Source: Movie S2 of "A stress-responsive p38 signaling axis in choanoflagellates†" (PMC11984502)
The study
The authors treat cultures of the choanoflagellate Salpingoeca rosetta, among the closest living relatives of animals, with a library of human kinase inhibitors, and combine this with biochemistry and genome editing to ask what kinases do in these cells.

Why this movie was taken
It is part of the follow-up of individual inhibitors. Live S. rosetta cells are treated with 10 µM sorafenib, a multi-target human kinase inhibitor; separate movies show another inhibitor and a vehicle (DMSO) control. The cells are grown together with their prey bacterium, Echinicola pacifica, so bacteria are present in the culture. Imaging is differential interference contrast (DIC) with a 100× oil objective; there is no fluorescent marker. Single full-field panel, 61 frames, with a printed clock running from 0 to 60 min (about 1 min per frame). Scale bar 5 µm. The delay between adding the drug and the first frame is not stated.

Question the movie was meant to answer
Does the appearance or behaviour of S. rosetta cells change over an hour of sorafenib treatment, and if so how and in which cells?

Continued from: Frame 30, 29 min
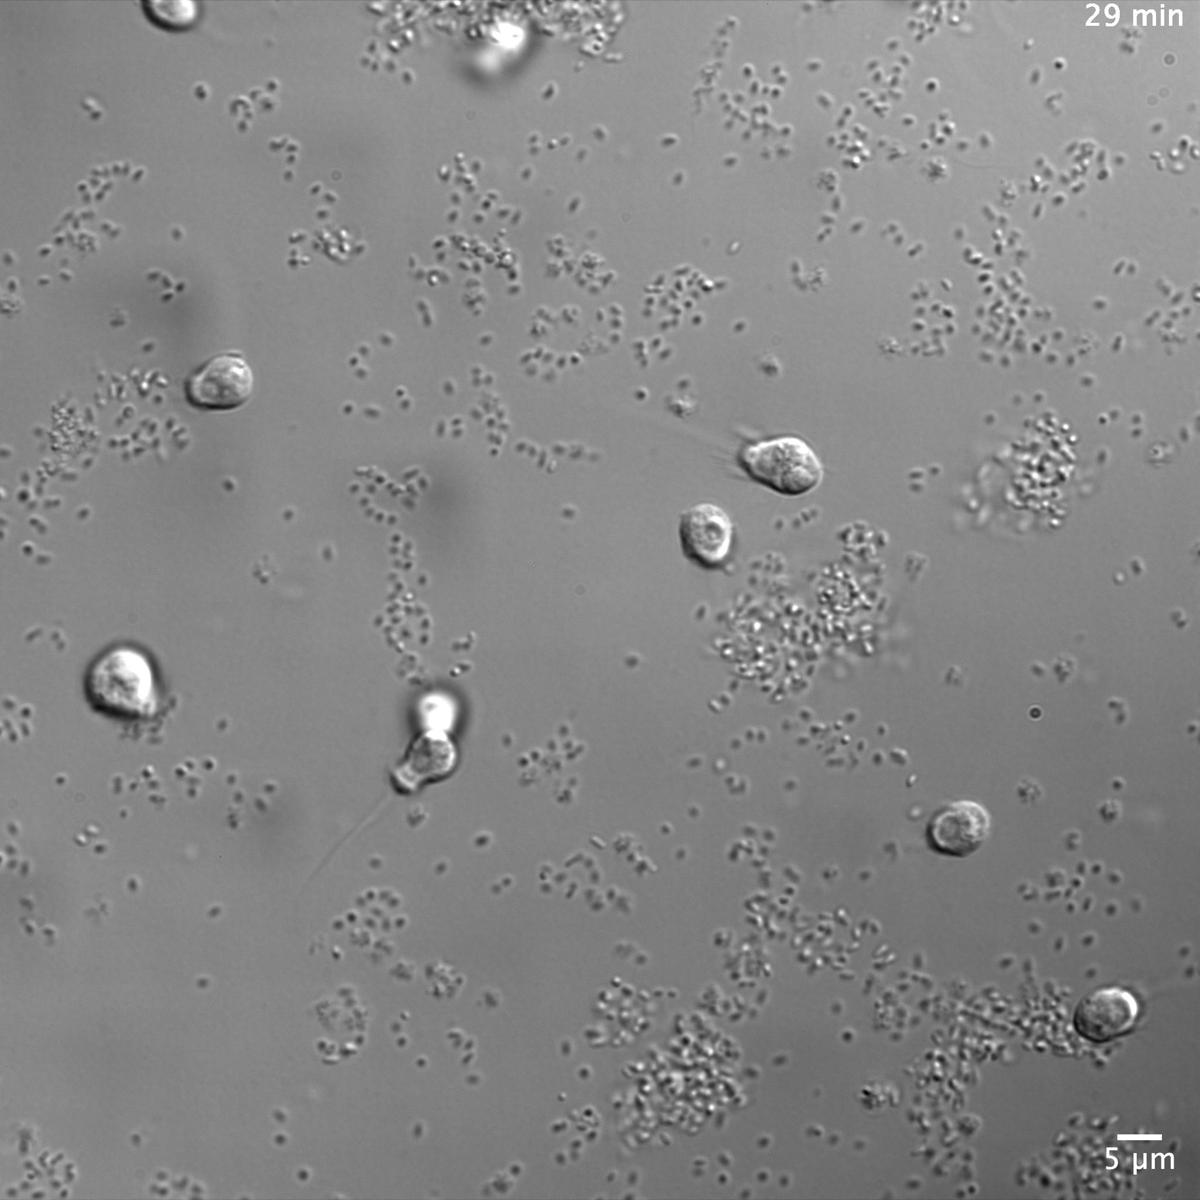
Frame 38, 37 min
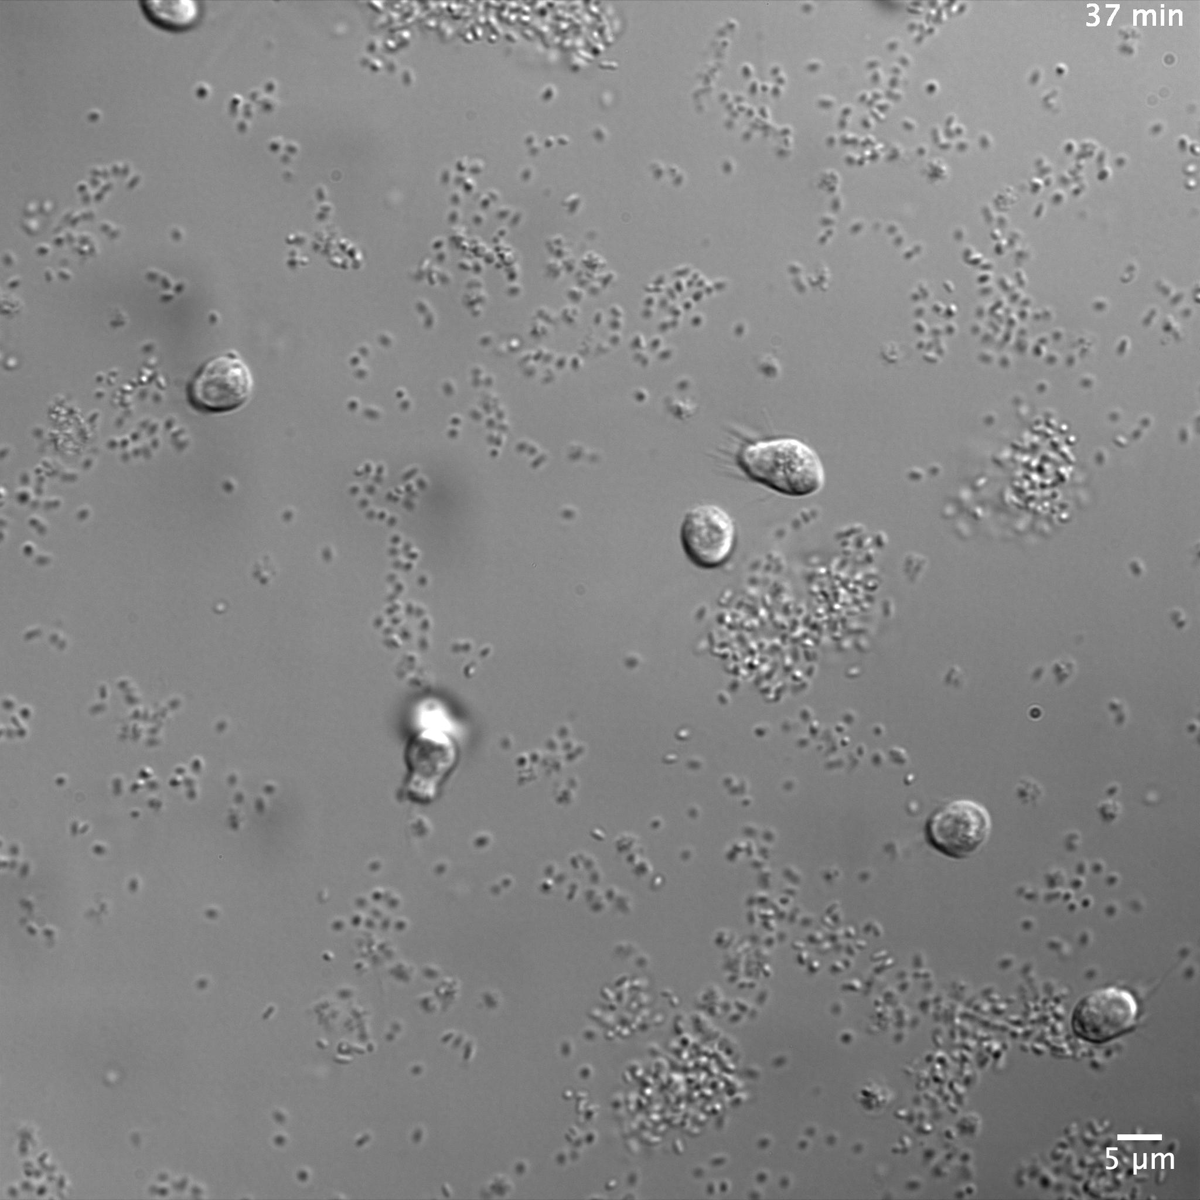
The former flask is now extending fine processes from its body as well as its collar, so the neck's relaxation has not been followed by quiet. By 31–33 minutes straight, hair-thin lines leave one flank, and by 35–37 another stands on the opposite flank. They lie outside the apical collar and are several, so they are neither microvilli nor the flagellum; they are probably filopodia, built on actin bundles in other cells. The body stays roughly pear-shaped but is starting to slim and lengthen slightly. Its large vacuole, still visible at 33–34 minutes, is no longer distinct at 37, having shrunk, emptied or moved out of focus.

The upper-left and isolated cells stay rounded, and the cell beside the flask becomes a smooth ovoid as its apical stalk fades from view.

In the pivoting pair, the out-of-focus partner shifts between 30 and 32 minutes. The necked cell swings nearly sideways at 35 and is back at 36, with its flagellum strongly curved and no swimmer in view, so its own flagellum may have turned it. Its neck survives the turn, supporting a stable cortical scaffold.

Free cells still swim: the large left-hand cell leaves within a minute, smears cross at 33 and 36, and a cell with adjacent rods appears only at 36. In-focus cells remain intact.

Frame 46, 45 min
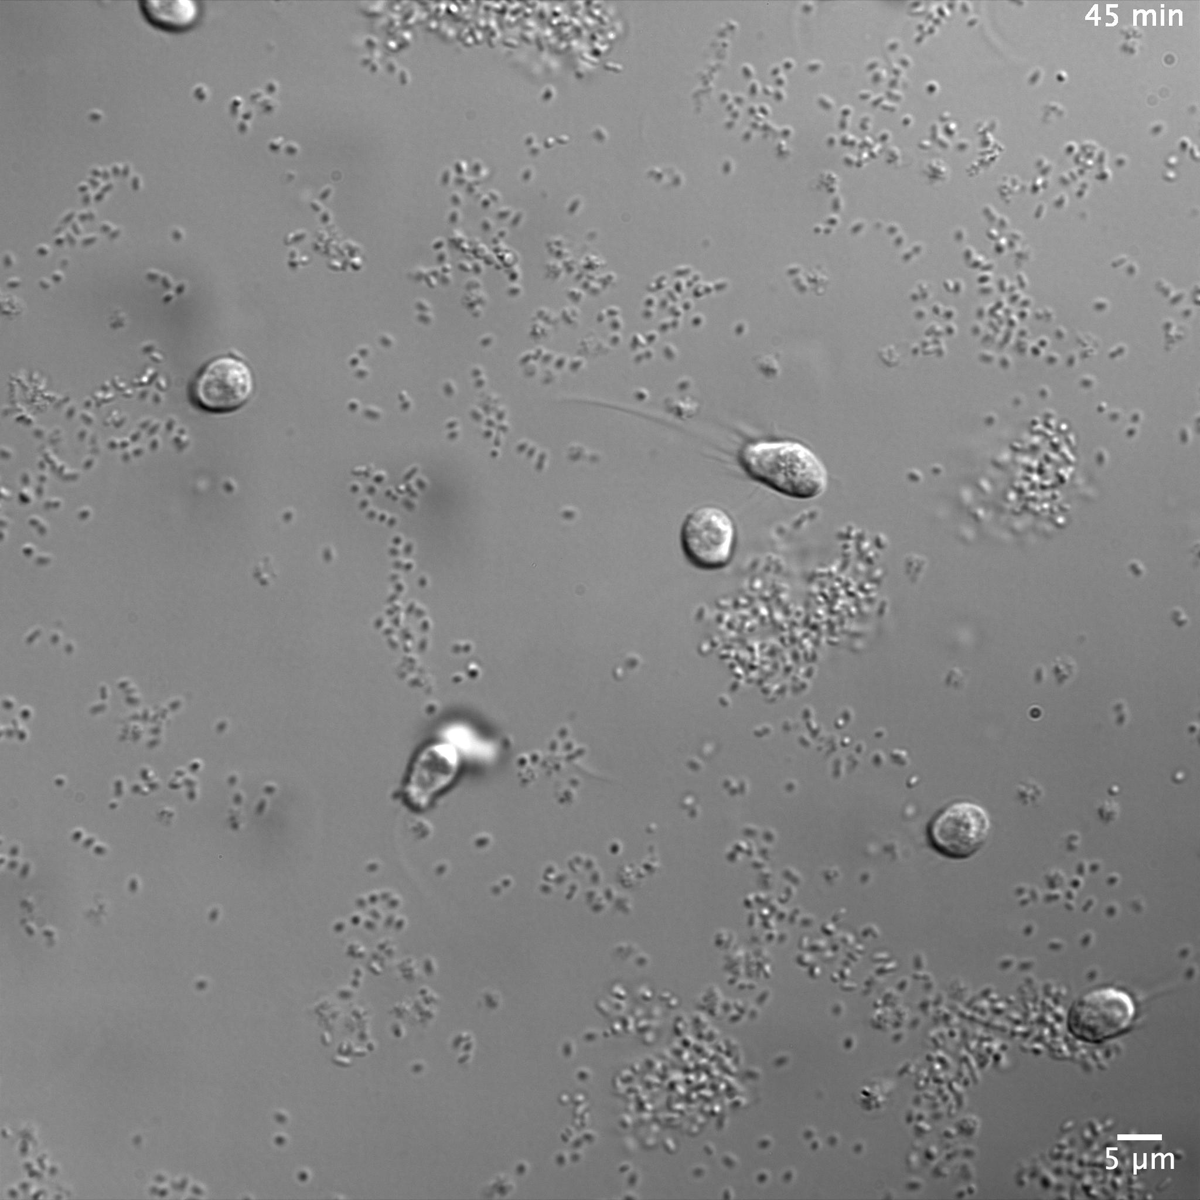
The former flask lengthens slowly as a whole and keeps putting out fine processes, a different change from its early neck. Its body is slimming from a pear toward an ellipse without a waist, while hair-thin lines up to about 4 µm long leave both flanks and a shorter one bends at its base by 43–44 minutes. Their angles change from minute to minute, so they are flexible and probably filopodia, though without an actin reporter retraction fibres remain possible. The other settled cells stay rounded, so elongation and visible filopodia are not universal here; the cell beside the flask gains a slight corner at one pole by the end.

The pivoting pair's necked cell swings sideways at 41 minutes, as blurred, probably swimming bodies pass beside it, and is mostly back a minute later with the partner still touching. Flow or contact from those swimmers could have pushed it this time, though its flagellum could also turn it. After that return, its sharp waist softens into a broad taper; cortical relaxation would fit, but the pair has also tilted.

The former flask shows a gently curved flagellum over 20 µm long at 42 and 45 minutes but not distinctly at 44, probably because it moves or leaves focus. Flagella and some swimming persist, with no visible lysis.

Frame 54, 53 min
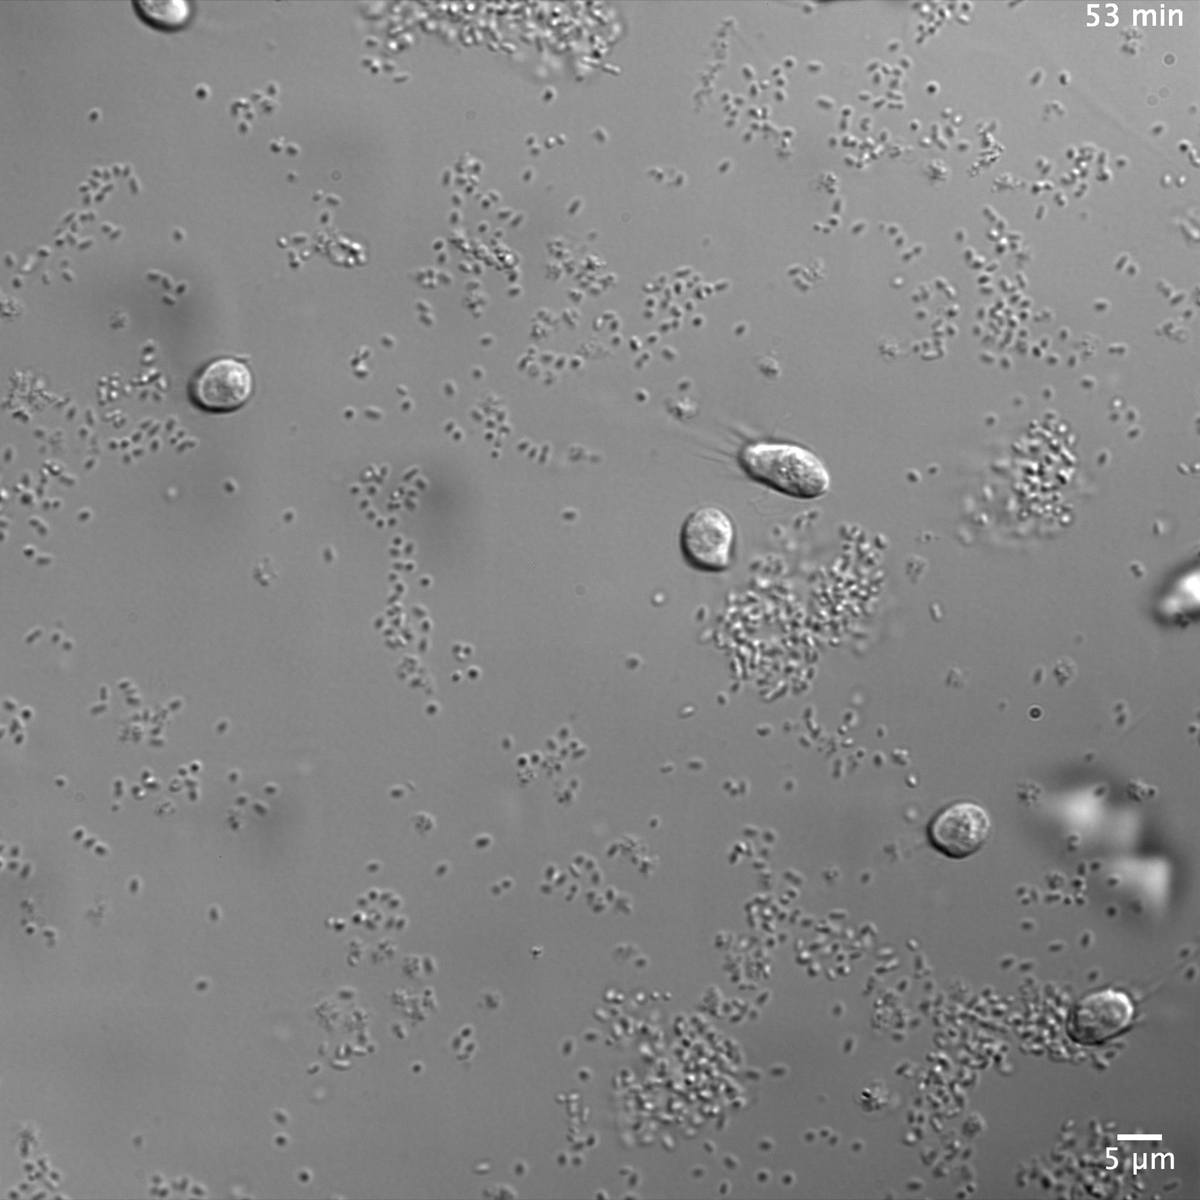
The long-settled pair breaks free and swims away, so after nearly an hour of recorded sorafenib exposure its motility is intact. It first reorients over about three minutes, its necked apical end swinging from one side to the other with a faint flagellum beyond it. Within the next minute the spot is empty and a blurred body lies about 15 µm away; a minute later two touching cells, one tapered, are some 30 µm farther on, then gone. These are most likely the same pair, still joined through the move. Nearby bacteria kept their places, so flagellar thrust after release of a weak surface hold is likelier than drift. No swimmer is visible beside the pair while it turns, so my 45-minute idea that neighbours impose its swings looks less necessary.

The former flask keeps lengthening and slimming, now an ellipse about 10–11 µm long. A fine process on its flank becomes long and wavy at 52–53 minutes, roughly 4–5 µm along its curve, while another sways on the opposite side; such flexible, changing threads are probably filopodia exploring the surroundings. The cell beside the flask has drawn one pole into a blunt point without becoming longer. The upper-left and isolated cells stay rounded and intact. New blurred swimmers arrive at the right by 53 minutes.

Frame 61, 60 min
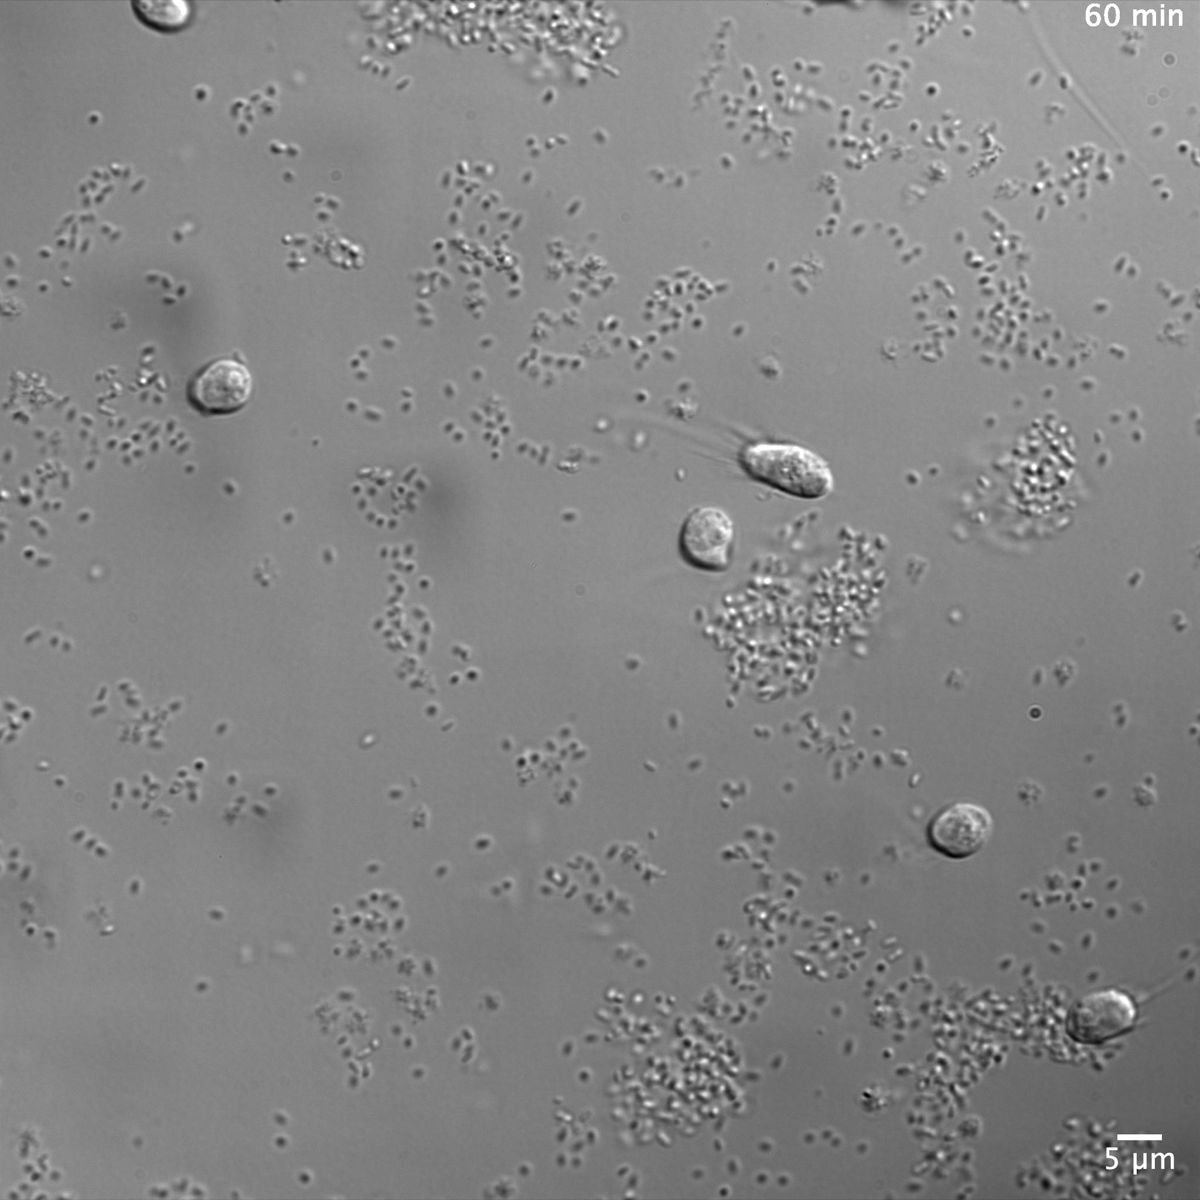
The former flask ends the hour elongated and still changing its fine processes. Its body, about 11 µm long, is a smooth ellipse roughly 1 µm narrower than the broad pear at 23 minutes, having lengthened little by little with its collar side-on; that makes renewed elongation likelier than tilt. This is a second shape change, without the early waist. The wavy process on its flank has shortened by 56–57 minutes and ends as a stubby hook close to the body, as a retracting filopodium might. The cell beside the flask keeps its pointed pole, while the upper-left and isolated cells stay rounded.

The former flask's flagellum changes from long and nearly straight at 58 minutes to curved at 60, so it is still moving, probably driven by axonemal dynein. Bacteria lie along it at the end, but no capture is visible. The swimmers at the right leave within the first minute. A curved line near the upper-right edge, present on and off with a changing curve, is probably the flagellum of a cell held just outside the field.

Over the hour, settled cells changed shape at different times, with no visible lysis or lasting loss of flagella. Fewer remain settled than at the start, probably because cells swam off. Whether the drug caused any of this needs matched vehicle-treated cells and faster imaging.

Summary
*Salpingoeca rosetta* feeds by beating one flagellum that draws bacteria to an actin-supported collar. The same flagellum moves unattached cells, while sister cells can stay joined. At 0 min, already in sorafenib, most cells were smooth and round to ovoid, many in touching pairs. Cells and pairs came and went while nearby bacterial patches largely stayed put, so swimming is likelier than drift. Between about 4 and 14 min most settled cells that stayed in focus formed blunt apical necks, each on its own schedule; the vacuole-bearing cell went from about 8 to 11 µm by 8 min, and both cells of the central pair from 8 to 10 µm. Most necks then relaxed by 16–29 min, although one pivoting cell kept its waist past 37 min. From about 20 min fine processes, probably filopodia, stood on the bodies of two cells, and from 31 min they grew clear on the former flask's flanks. That cell then lengthened again, from about 9 to 11 µm, as a slimmer ellipse without a waist. Collars and flagella persisted, and the pivoting pair swam away, apparently still joined, between 48 and 51 min.

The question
Appearance changes; motility less so. Compare 3 with 8–14 min for necks, 12 with 23 min for shortening of the flask, and 23 with 60 min for its slow re-elongation and body processes. The neck response reached most settled cells but was asynchronous and largely reversible; the late elongation with obvious filopodia is clear in one cell, while the upper-left and isolated cells ended rounded. Smeared swimmers, flagella that change curve and the pair's late departure show that motility persists in some cells. No lysis is visible; beat rate cannot be judged. In the paper's vehicle movie a few cells stay round or short pears for the first hour, keep rods at their apical side and later divide, with no flask or body processes seen. This makes a drug effect plausible, but that movie has few cells, 5-min frames and lower contrast, so fine processes could be missed there, and the treatment start is unknown here.

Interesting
1. Apical necks form and relax, then filopodia and a second elongation follow, all with the flagellum present. This differs from the amoeboid state under tight confinement, in which *S. rosetta* blebs and most cells retract the flagellum (PMC7895527). Regional actomyosin contraction for the neck and actin bundling for the filopodia are guesses; posterior filopodia occur in untreated cells (PMC6481868). Confidence: high that the flask changed shape twice, moderate for filopodia, low on mechanism. Test: blinded 3D shape tracking in DMSO and sorafenib, with an actin reporter and myosin inhibition.

2. Settled cells fall from more than twenty at 0 min to about six at 60 min, including edge cells, with much of the loss by 12 min. Drug-weakened adhesion, recovery from mounting, or ordinary turnover could cause this. Confidence: high in the decline, low on cause. Test: attachment assays with matched mounting and drug washout.

3. Feeding may fall. Rods at the collars of the flask and the pivoting cell in the first minutes are mostly gone by 12 min, while long flagella are sharply visible; the flask's large vacuole, distinct until about 34 min, is not after 37. Weaker current, poorer prey adhesion, emptying or focus could explain this. Confidence: low. Test: fluorescent bacteria, a membrane dye and high-speed flagellar imaging, with and without drug.

